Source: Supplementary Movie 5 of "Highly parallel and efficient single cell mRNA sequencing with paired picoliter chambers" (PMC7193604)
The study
The authors build a microfluidic chip meant to bring one cell and one barcoded bead together in each of hundreds of reaction units, and test its loading, mixing, lysis and sequencing.

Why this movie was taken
It is part of the tests of the loading steps. Cell suspension is run through the cell channel; beads (20–40 µm across) are loaded beforehand. The cells are probably human K562 stained with Calcein AM, as in the loading test in the text; the movie itself is not labelled. Untreated cells; greyscale image. Four units are in view. The wider channel (top) is for beads and the narrower one (bottom) for cells. In both, each unit has a capture chamber with a small orifice on a straight path, and a long loop as bypass. A connection channel joins the two chambers, crossed by a blocking valve that is closed during loading; a driving pump lies below each chamber. The protocol gives 0.015 mL/h for cells. Frame interval and scale bar are not given.

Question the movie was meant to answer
What path do cells take when they reach each unit, and where do they end up?

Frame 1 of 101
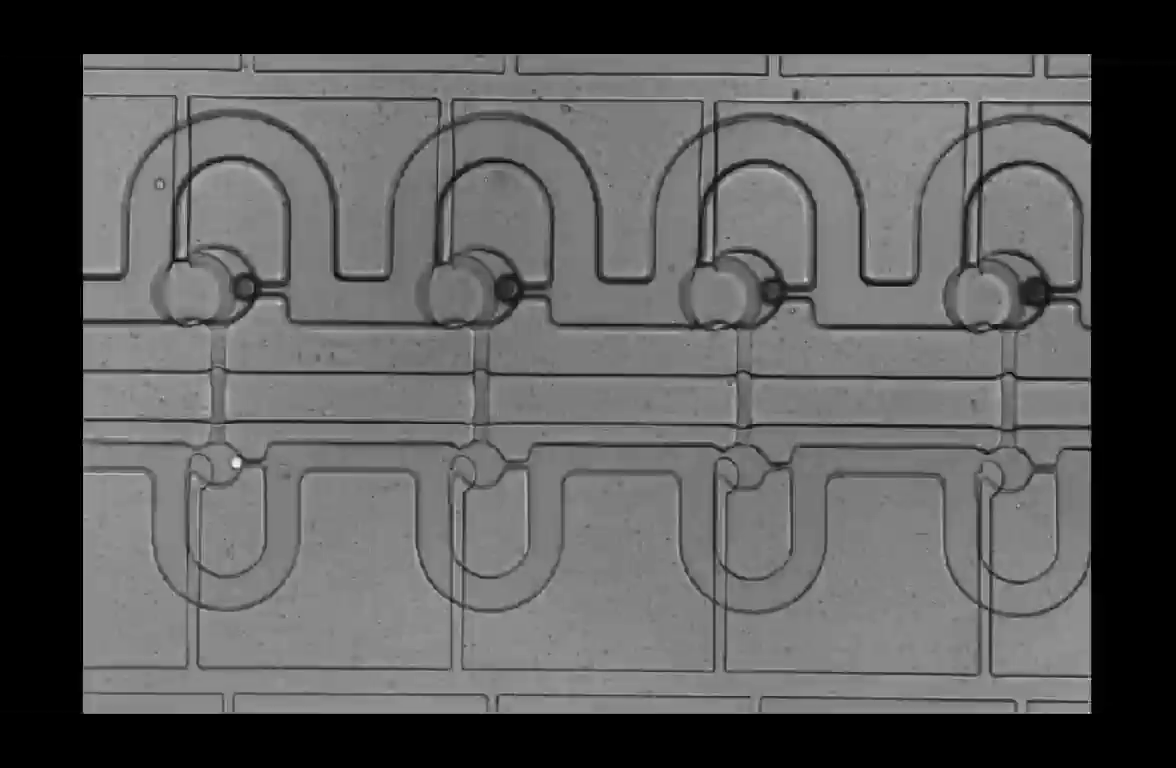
Each unit is a hydrodynamic trap meant to hold one cell opposite one barcoded bead, so that after lysis the cell's mRNA can bind that bead alone. K562 cells, if that is what these are, are non-adherent leukaemia cells that travel in suspension as separate spheres, so flow rather than adhesion has to position them. An empty chamber should offer an easier path through its orifice than the long loop does, drawing the first cell in. Once lodged, that cell should plug the orifice, raise its resistance and send later cells around the bypass. The run tests whether cells obey this rule, and whether a soft cell stays put under pressure or squeezes through.

Bead loading is already done: a dark, round bead sits at the orifice of all four bead chambers, although the fourth is too dark to exclude a second particle. On the cell side, one bright, round cell already rests against the orifice of the first chamber, while the other three look empty. The orifices lie on the same side of every chamber, so flow probably runs from the occupied unit toward the empty ones. If so, the next cell should bypass the first unit and enter the second.

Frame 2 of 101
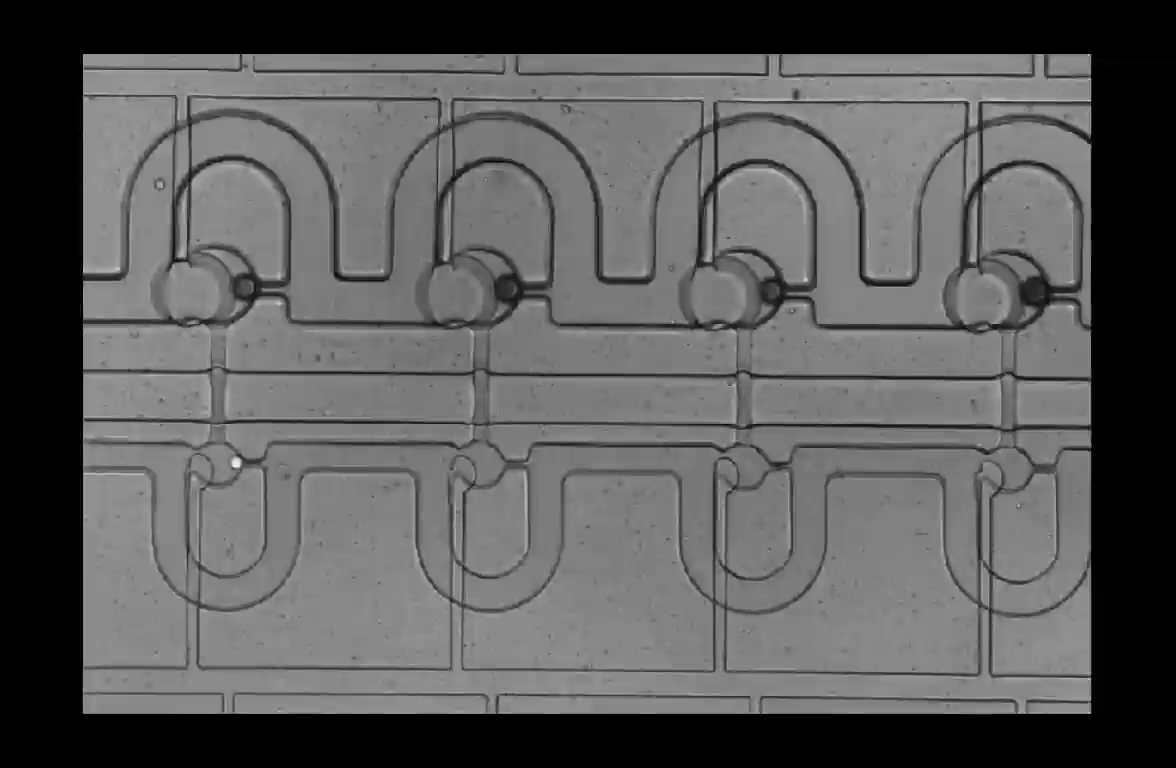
The system did not visibly change over this single frame. The trapped cell still rests at the mouth of the first orifice and remains round, with no part of it visibly drawn into the constriction. If flow is on, the pressure across the cell is so far too low to push it through, probably because the bypass loop carries most of the flow and limits the pressure drop. One frame is a weak test, though, and flow itself cannot be confirmed because nothing is seen travelling in the cell channel.

The other three cell chambers remain empty, as expected if cells arrive one at a time from a dilute suspension. All four beads also hold their places.

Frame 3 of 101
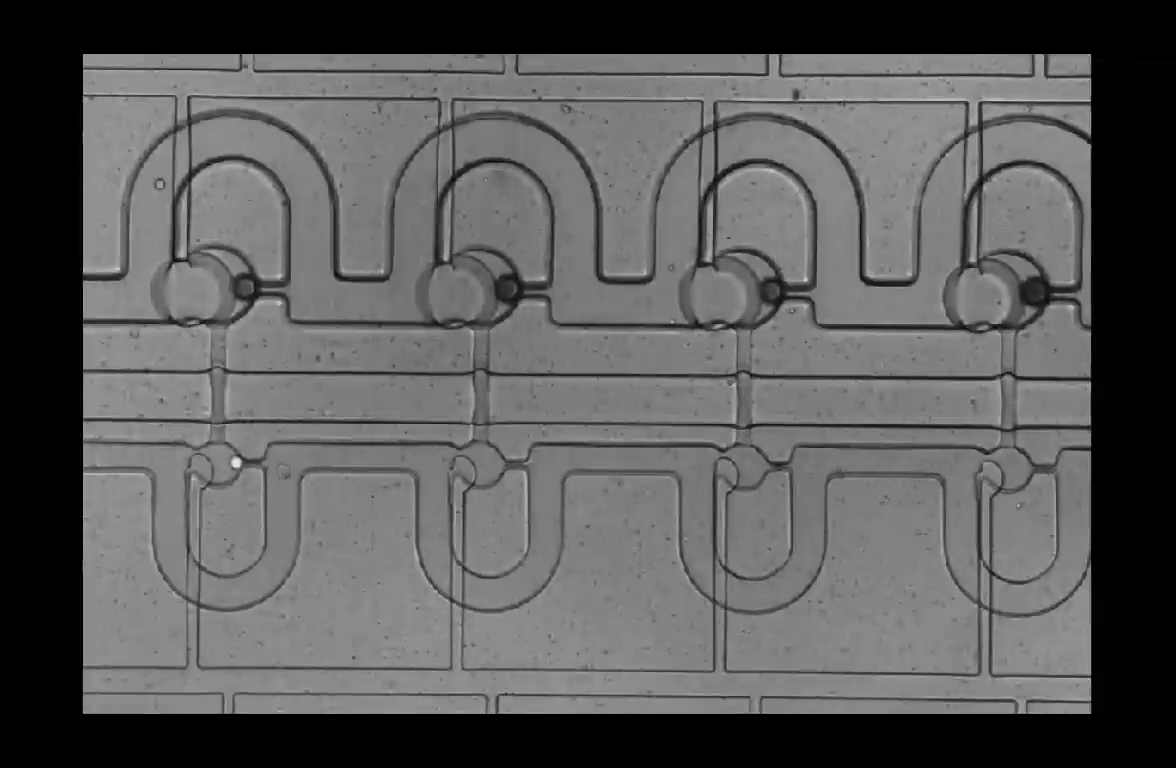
The system again did not visibly change. The trapped cell stays seated at the first orifice, still round and with no visible part drawn into the constriction. That fits a cell whose cortex and nucleus resist whatever pressure acts across it, but it would look the same if the flow were paused. No new cell has entered the channel, so neither the diversion around an occupied unit nor capture in the next empty one has been tested yet.

A faint, roughly cell-sized body lies just downstream of the first orifice, at the top of the first loop's exit arm, and also stays in place in both frames. It could be a pale cell in transit, a cell briefly held against the wall or floor, or a mark on the chip; one frame without movement cannot separate these while flow itself is unconfirmed. The other three cell chambers remain empty, and all four beads hold their positions.

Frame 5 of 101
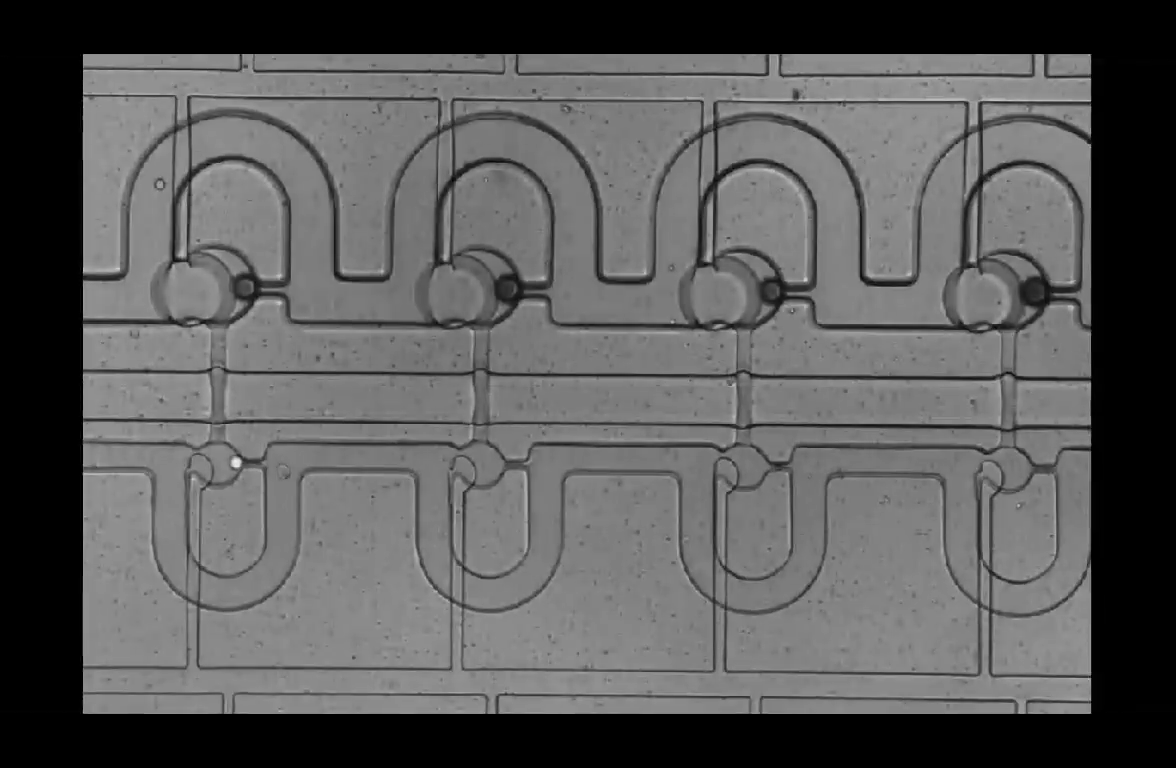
The system did not visibly change. The trapped cell keeps its seat at the first orifice and stays round and bright, with no sign of shrinking, swelling or being drawn into the constriction. If the brightness is retained Calcein, its membrane is still intact, because live cells trap the cleaved dye and ruptured ones lose it quickly. In this greyscale view, though, a round cell focusing transmitted light could look much the same, so brightness alone does not prove viability.

The faint body just past the first orifice has still not moved. It has a closed, slightly oval, cell-sized outline, which suits a pale cell resting at the top of the exit arm, but nothing else is moving to show that flow is on, so its stillness does not tell a stuck object from a waiting one. No new cell has come into view and the other three cell chambers remain empty, so the wait is probably just the spacing between cells in a dilute suspension, and the bypass rule is still untested.

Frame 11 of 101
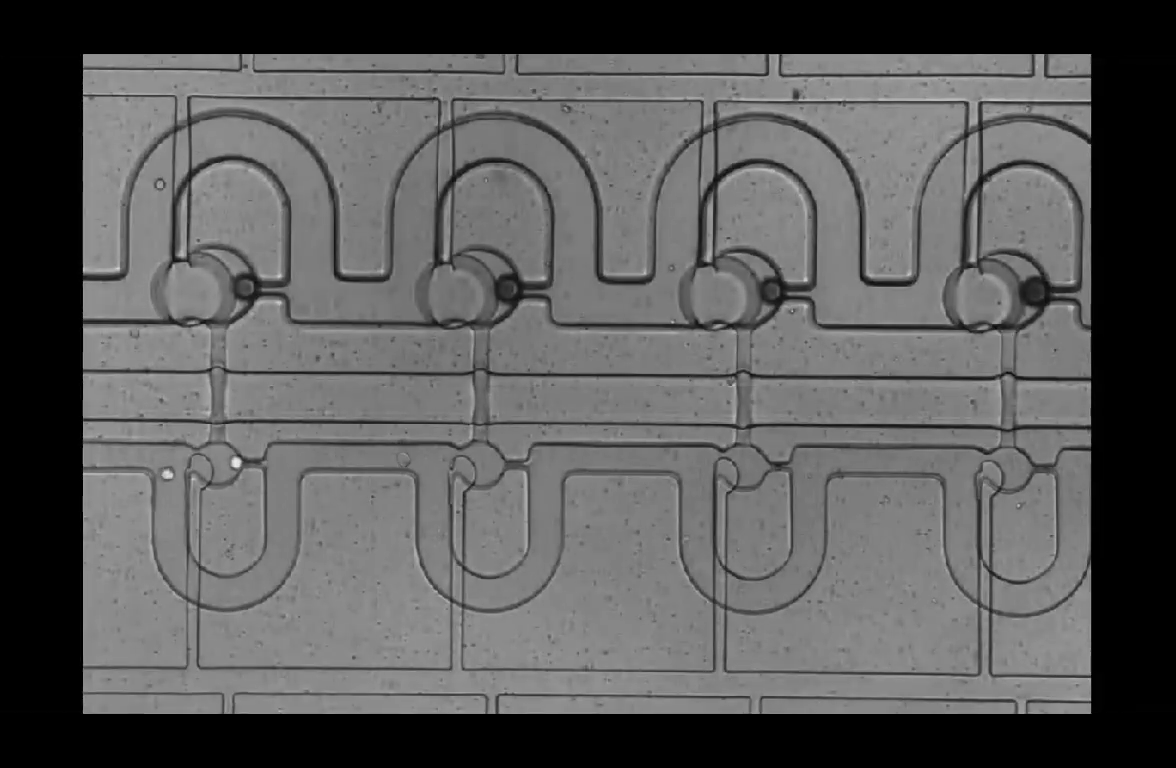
Flow is carrying cells from the first unit toward the second, confirming the direction inferred earlier. The pale, cell-sized body just past the first orifice has moved most of the way to the second chamber, so it is a cell or cell remnant in transit. Its paleness may mean that it has lost dye and contents through a leaky membrane, or that it was never stained. It moves in jumps between still periods, which could be intermittent flow or repeated video frames, so its earlier stillness was weak evidence.

A second bright, round cell has arrived at the mouth of the first bypass loop, while the trapped cell still holds the orifice. The newcomer then stays there while the pale body keeps advancing, so it is probably held by contact with the wall or floor, or by locally slow flow. Its position fits diversion by the plugged orifice, but it has not yet entered the loop's bend.

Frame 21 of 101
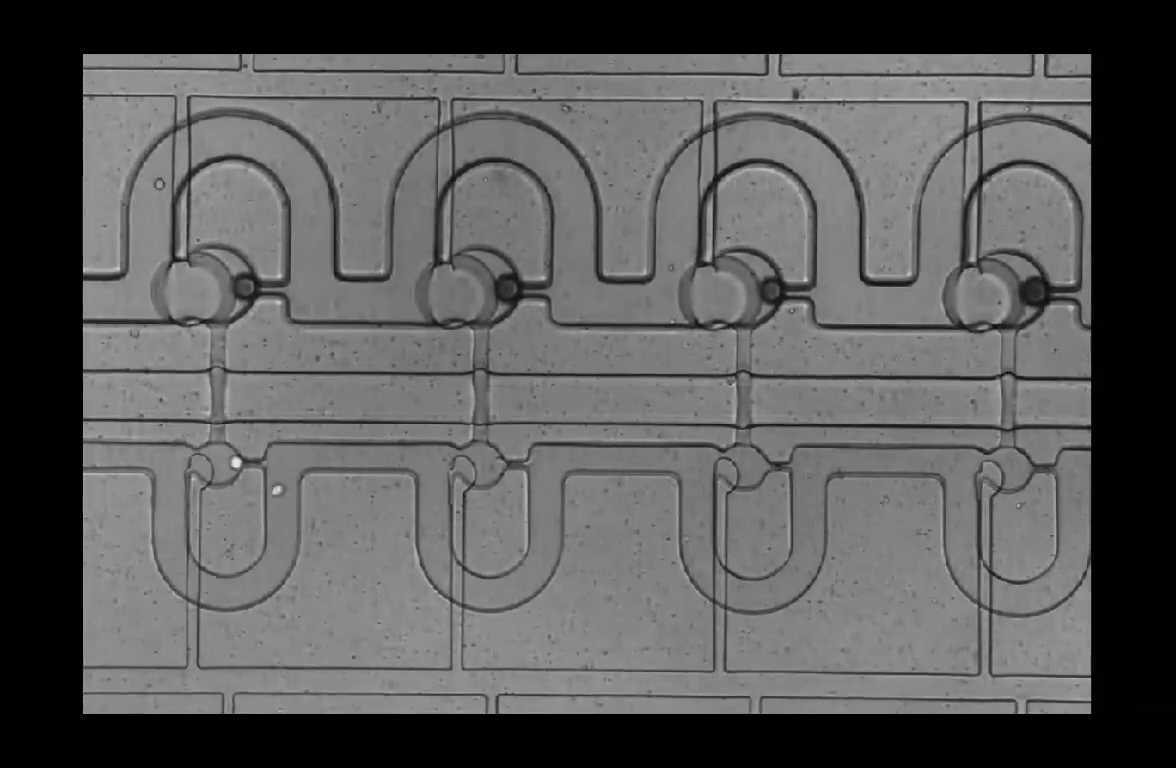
The first bright newcomer has now been diverted around the occupied unit, the first direct evidence for the bypass rule. It left the loop mouth, travelled down the entry arm and round the bend, and is now near the top of the exit arm, while the trapped cell stays round at its orifice. The seated cell probably obstructs the straight path enough for most flow to take the loop, carrying the newcomer passively. Whatever held the newcomer at the mouth was brief, so firm adhesion is unlikely.

The pale body has meanwhile entered the empty second unit, as expected if the open orifice draws flow inward. It crossed the second loop's mouth to the chamber entrance, then lay inside the chamber at the edge of the pump outline, and is now a barely visible outline at the orifice. It crossed the rest of the chamber without a long delay. One sighting cannot show whether it will hold or squeeze through, as a soft, damaged cell could.

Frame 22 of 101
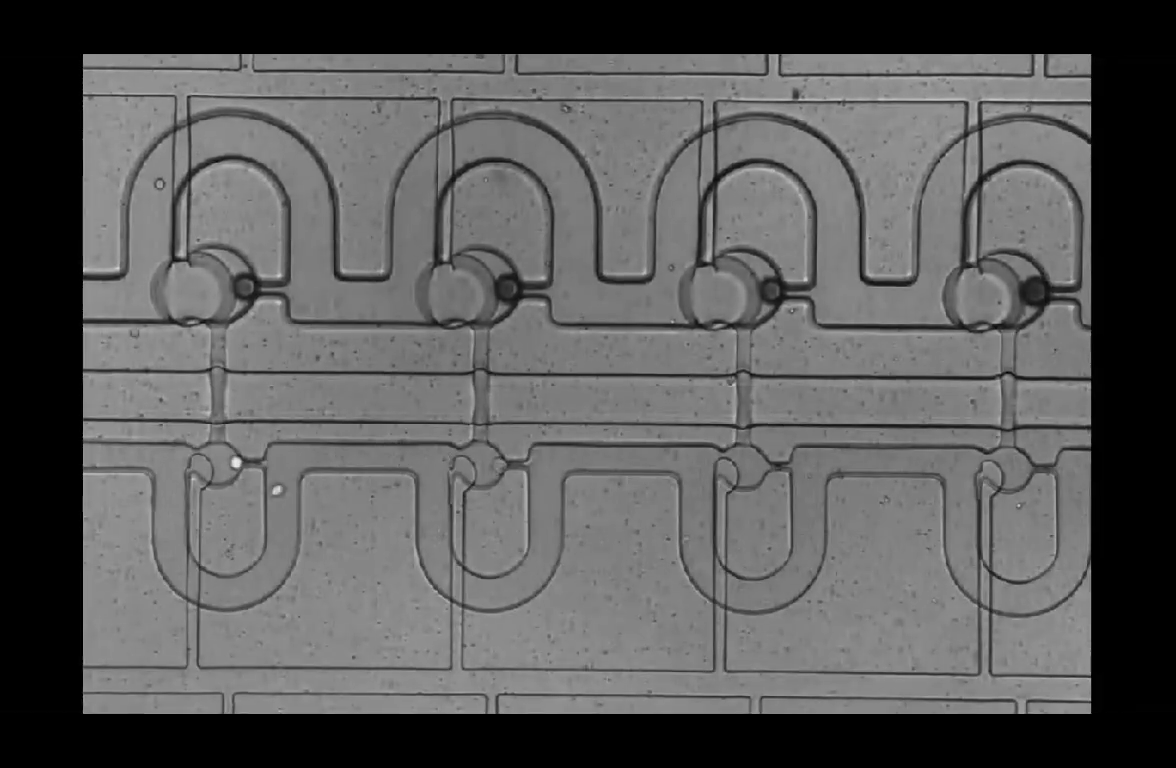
The system did not visibly change over this single frame, but the pale body's capture is easier to see: a faint, round, cell-sized outline sits at the second chamber's orifice, in the place it had just reached. Its path fits an open orifice drawing the first arrival into an empty unit instead of the loop. One frame cannot show whether it will hold or squeeze through, and its low contrast still suggests an unstained or damaged cell, which would be a poor mRNA source.

The bright bypassing cell has not advanced from the exit arm of the first loop, and the seated cell still holds its orifice. If the pale body plugs the second unit, the bright cell should now be diverted there too, so the test of an empty trap may pass to the third unit.

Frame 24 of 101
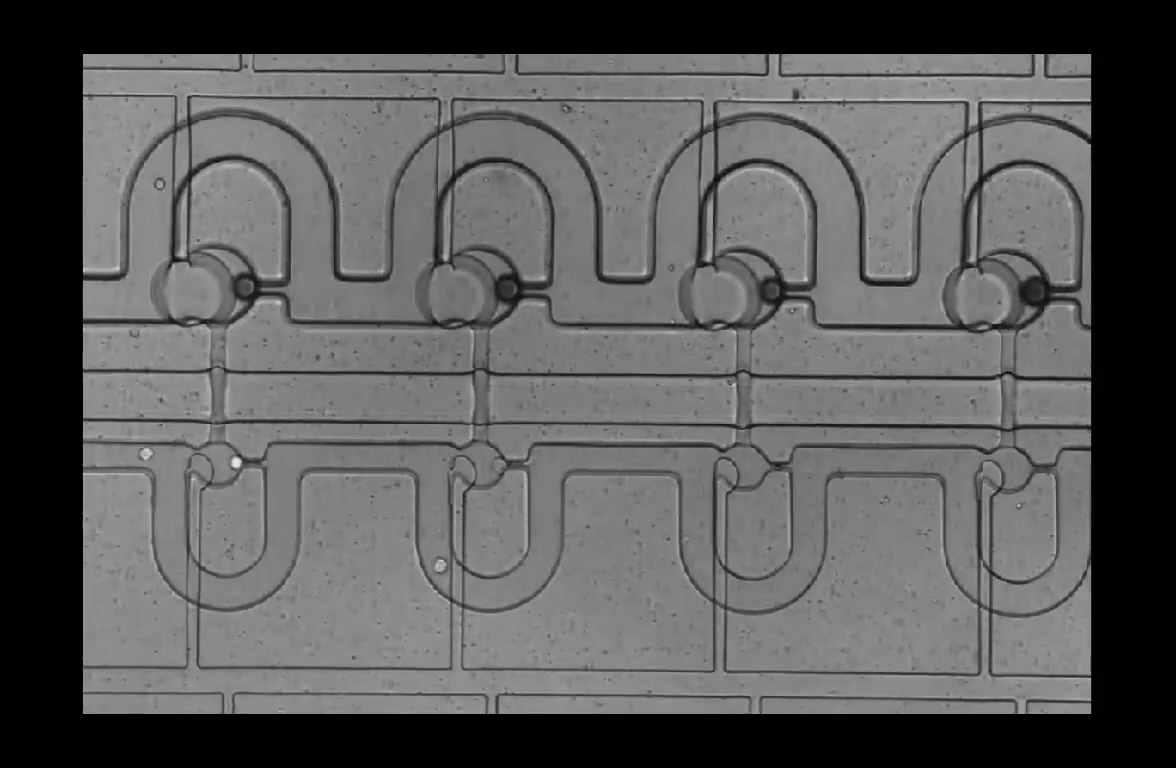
The second unit now behaves as occupied: the bypassing cell has passed its chamber entrance and is well down the entry arm of the second loop. The faint outline is still at that chamber's orifice, so the pale body has probably plugged enough of the straight path to send most of the flow around it, as predicted. The cell was still in the first exit arm one frame earlier, so I infer that it is the same cell. An open trap can also miss a cell, so one diversion does not prove that the pale body seals the orifice.

The diverted cell looks rounder and greyer than before. Its brightness therefore probably depends partly on its height or focus, which weakens my earlier suggestion that the pale body is unstained or damaged.

A new round cell has arrived just upstream of the first unit, where the trapped cell still holds. It should take the first loop, while the leading cell heads for the empty third trap.

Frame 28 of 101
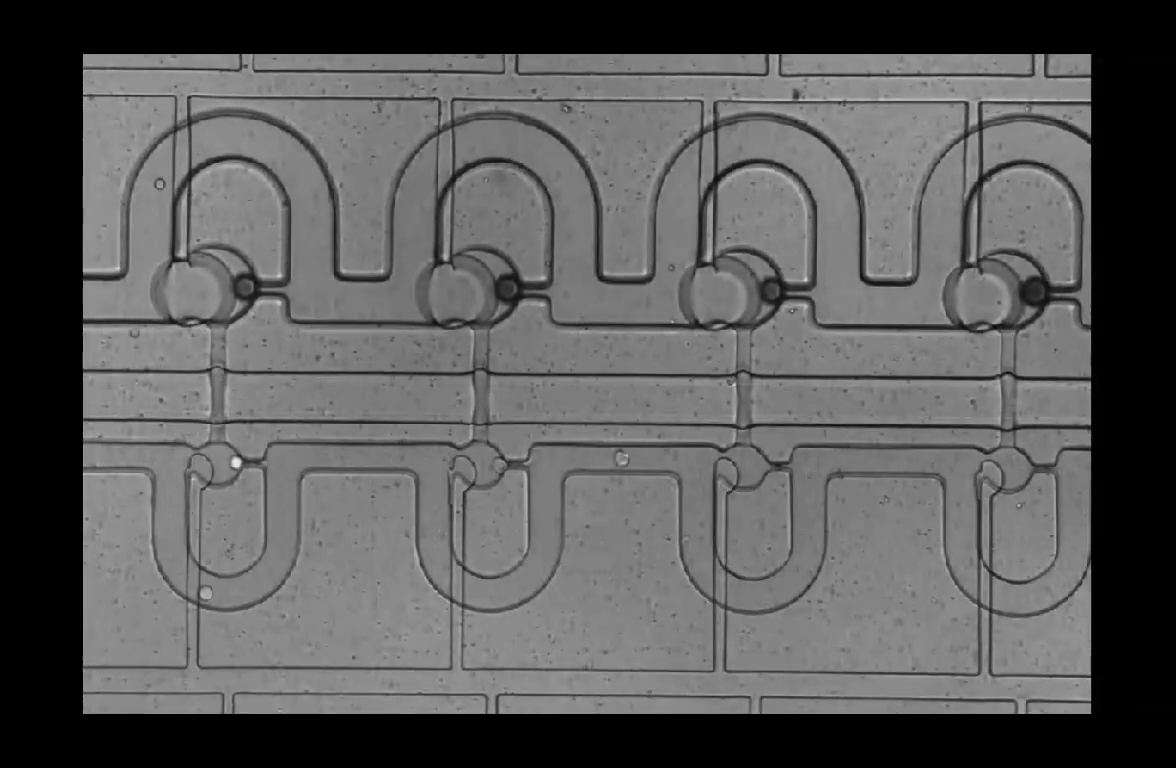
Both moving cells have been diverted around occupied traps, so the bypass rule now holds at two units. The leading cell has apparently completed the second loop and is in the straight channel approaching the empty third trap. The newcomer has entered the first loop and reached its bend, as predicted. Both seated bodies, the bright cell at the first orifice and the faint one at the second, remain in place, so any flow leaking past them has dislodged neither.

Both travelling cells kept still, then changed position at the same step. Cells have shifted only on every third or fourth frame so far, a beat too regular for adhesion or for flow that stops and starts by chance, so these are almost certainly repeated video frames. Real speeds cannot be read, but distances within one step can be compared: the leading cell covered nearly twice the newcomer's. Cells closer to a wall or floor ride slower fluid, which may explain the gap.

The leading cell now gives a clear test of an open trap: the third orifice should draw it in.

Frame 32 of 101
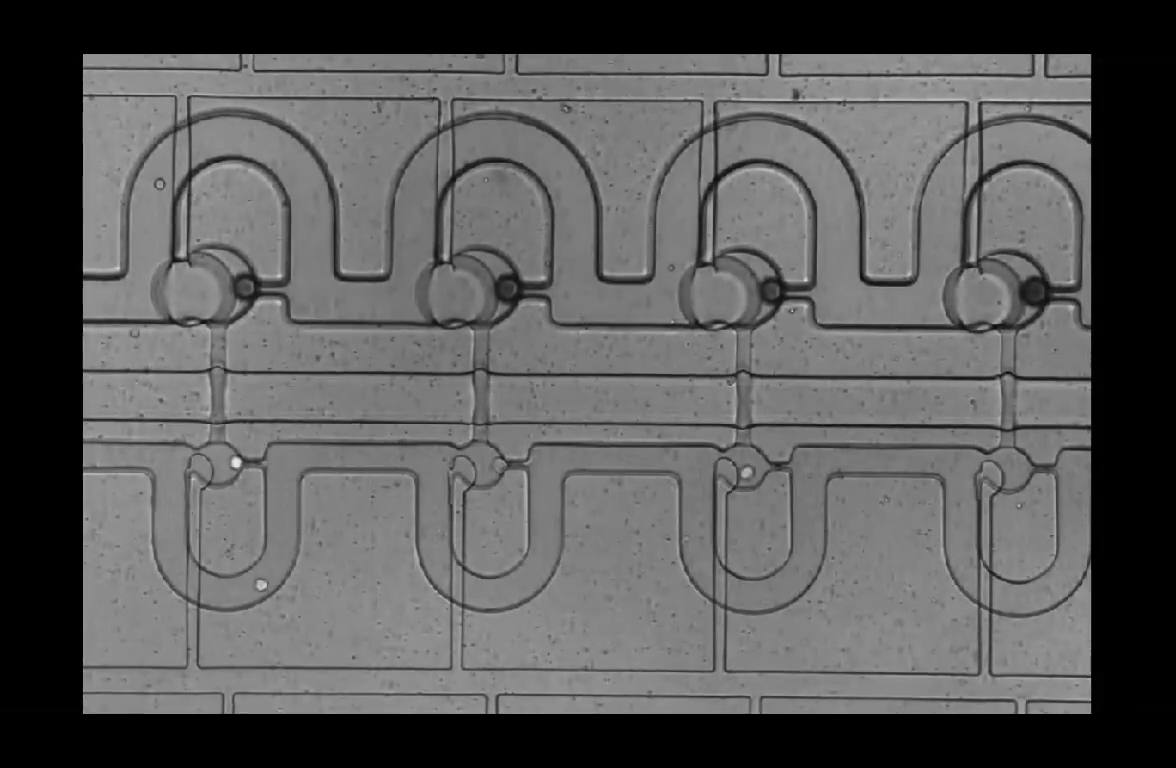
The empty third unit has drawn the leading cell in. The cell crossed the open mouth of the third loop and is now inside the capture chamber, where the same cell had been diverted at the two occupied units. That contrast within one cell is the strongest support yet for the trapping rule: with its orifice open, the straight path carries enough flow to pull in a cell, and a seated cell removes that pull. Capture is not complete, because the cell lies short of the orifice near the chamber's side wall, so it has probably not yet plugged the straight path.

The newcomer has rounded the bottom of the first loop toward its exit arm, and both seated bodies hold. The leading cell again covered about twice the newcomer's distance. The loop is only about a quarter wider than the straight channel, so slower fluid there can account for part of that gap at most if the channels are equally deep. Most of it probably reflects where each cell rides across the channel or how high it sits above the floor.

